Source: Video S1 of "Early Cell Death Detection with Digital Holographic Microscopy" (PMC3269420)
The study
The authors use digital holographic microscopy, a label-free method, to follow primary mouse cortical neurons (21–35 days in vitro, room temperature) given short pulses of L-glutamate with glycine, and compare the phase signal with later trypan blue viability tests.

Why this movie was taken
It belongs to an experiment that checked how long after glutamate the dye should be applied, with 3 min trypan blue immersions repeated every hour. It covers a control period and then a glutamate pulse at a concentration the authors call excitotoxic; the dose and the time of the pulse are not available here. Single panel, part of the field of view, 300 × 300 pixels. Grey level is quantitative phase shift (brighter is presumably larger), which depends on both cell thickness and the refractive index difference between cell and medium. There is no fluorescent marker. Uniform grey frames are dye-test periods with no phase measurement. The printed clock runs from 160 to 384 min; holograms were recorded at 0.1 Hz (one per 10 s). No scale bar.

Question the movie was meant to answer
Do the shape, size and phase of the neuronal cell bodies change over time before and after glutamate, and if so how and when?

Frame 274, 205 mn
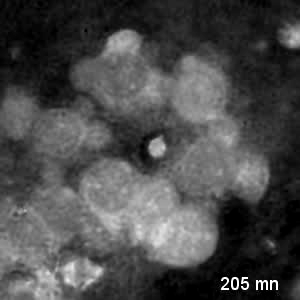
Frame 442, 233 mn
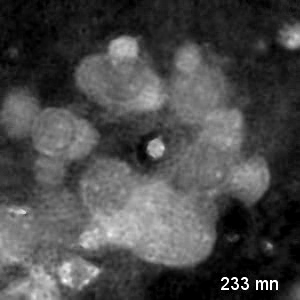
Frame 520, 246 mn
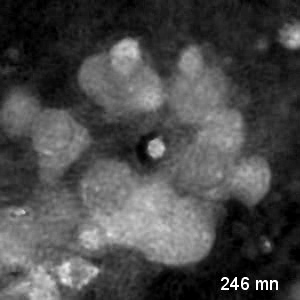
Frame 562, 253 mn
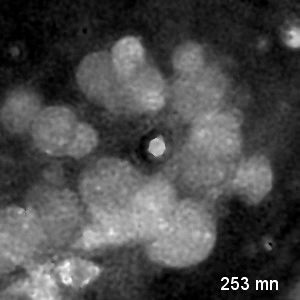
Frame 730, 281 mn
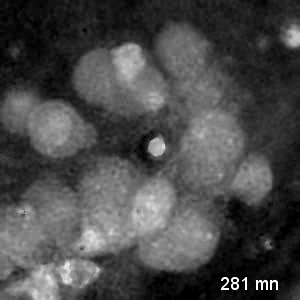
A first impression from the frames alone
Probable nuclei seem to invert contrast: pale discs early, high-phase discs late. Seen: at about 204-217 min several somata contain round zones that are paler than the material beside them. Clearest are the rounded cluster soma, the high-phase cell near 211-217 min and the drop-shaped soma. From about 309-384 min the discs standing out in these cells are higher in phase than the cytoplasm, and in the ovoid cell the late disc is narrower than the early round contour. Known: in several cell types the nucleus has a lower refractive index than the cytoplasm. Inference: nucleus and cytoplasm may take up water in sequence. The nucleus would swell and dilute first and push dense cytoplasm aside; later the cytoplasm dilutes or leaks while chromatin persists or condenses. The crossover time would then mark a second step of injury that soma-averaged phase cannot show. The notes treat the late discs but not this reversal. Main uncertainty: the early and late discs may not be the same structure.

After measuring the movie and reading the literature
Poisoned neurons: partly pale centres, later dense discs
After a toxic glutamate dose, a round zone in two of five cultured neurons is paler than the cell material on some sides of it, and over the next two hours the region carrying the same specks becomes a smaller disc denser than everything around it, probably a swollen nucleus that condenses.

No disc in this movie is paler than its surroundings on every side. In an eight-sector test against the local rim, run on four of the five cells, the early pale zone is confined to three newly negative sectors in the rounded cluster soma and four in the right oval cell. In the edge cell the main negative sectors face a brighter neighbour and were negative before the pulse; the ovoid cell is hardly pale at all; in the drop cell a dense blob crosses the disc. The first reader's reversal therefore holds in two of five cells, on part of the circumference.

In those two, somata swell and dim near 200 min, and within ten minutes a round zone about 12 um across appears, bounded in places by brighter material. By 382 min the discs are brighter than their rims in all eight sectors in four of four cells tested. In the cluster and oval cells the disc radius falls from about 23 px to 15 px or less, while disc phase rises and nearby cytoplasm falls. Four of four hand-picked specks, in three cells, travel from the early disc to the inside or edge of the late one, better than all 341 random tracks. This answers the reader's main doubt in part, although two specks converge less than the outline shrinks.

The simplest reading is a nucleus swollen and dilute early, condensed late, in cytoplasm first gathered into pockets and then diluted. Nuclear identity is inferred: there is no DNA marker, and no figure shows this field after glutamate. In another culture of the paper trypan blue lies over similar late discs. Thickness and overlap remain a strong rival for the early half, because the deficit is largest toward pockets and blebs and only 6-10 grey levels against thin cytoplasm. One projection cannot separate index from thickness.

The claim that the crossover times a second step of injury failed its test. Changing the reference from dense pocket to thin rim moves the cluster crossing from 330 to about 235-240 min, and one crossing sits in a dye gap, when refocusing could occur. Defocus alone does not invert such discs in simulation.

The source already reports swelling, blebbing and later nucleus condensation in this movie, and plots soma averages only. Lower nuclear index in live cells, higher index in apoptotic nuclei and early nuclear swelling in injured neurons are known. What remains is a modest two-cell case, to be settled with a DNA dye and tomography.

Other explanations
1. Thickness and overlap only in the early half (cytoplasm piled into tall pockets and blebs, or a neighbour, beside a nucleus of unchanged relative index): about 40%, and favoured for the edge and ovoid cells. For: one-sided deficit, two negative sectors in the cluster and two in the edge cell predate the pulse, small effect against a thin rim. Against: bright rim arc around the cluster disc where the cell is thinning.
2. Early and late discs are different structures: about 15%. For: specks approach 16% while radius falls about 35%. Against: 4 of 4 specks carry over.
3. A blob moving across the disc: the case in the drop cell; possible in the oval cell.
4. Defocus or display scaling as cause of the sign change: <5%. In simulation (0.66 um, NA 0.4 assumed) a 13 um disc keeps its sign to 100 um defocus and an 8 um disc to 50 um. Mechanical refocusing during dye tests may add to the steps across gaps.
5. Trypan blue uptake or permeabilization adding to the late rise: about 25% as a contribution. For: step at 320-330 min in three cells. Against: oval and edge cells were already positive on most or all sides by about 310 min.

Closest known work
Nearest opened paper: PMC3269420 (the source, opened): same cells, swelling, blebs, late condensed nuclei. Left as new: only the early part-pale stage and its reversal in 2 of 5 cells.
PMC7732746 (opened by passages): nucleoplasm has lower refractive index than cytoplasm, and drugs do not overturn the order; live human lines, no death.
PMC11174527 (opened by passages): apoptotic SH-SY5Y nuclei are smaller with higher refractive index; no early pale stage in the passages read.
PMC6170374 (opened by passages): nuclear expansion and chromatin margination as immediate signs of neuronal hypoxia; stained brain sections, no phase imaging, no reversal.
PMC3758302 (opened by passages): cortical neurons swell and bleb under excitotoxic agonists; nuclear phase not treated. It cites Ikeda et al. 1996, 'Nuclear disintegration as a leading step of glutamate excitotoxicity in brain neurons', not available here and not read; it may already describe the early nuclear change.
PMC9359995 (title and abstract only): chromatin compaction precedes apoptosis in cortical neurons.

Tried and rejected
Crossover time as a marker of a second injury step: rejected as measured; it moves by about 90 min with the cytoplasm reference and one crossing lies in a dye gap. Reversal in all five cells: rejected; the eight-sector test left two. 'Pale on all sides': 0 of 4 cells. Automatic early disc fits for the drop, edge and ovoid cells failed, so no early size is quoted. Defocus inversion: simulated and rejected. Debris as a display reference: dropped, as it changed with swelling and gaps.

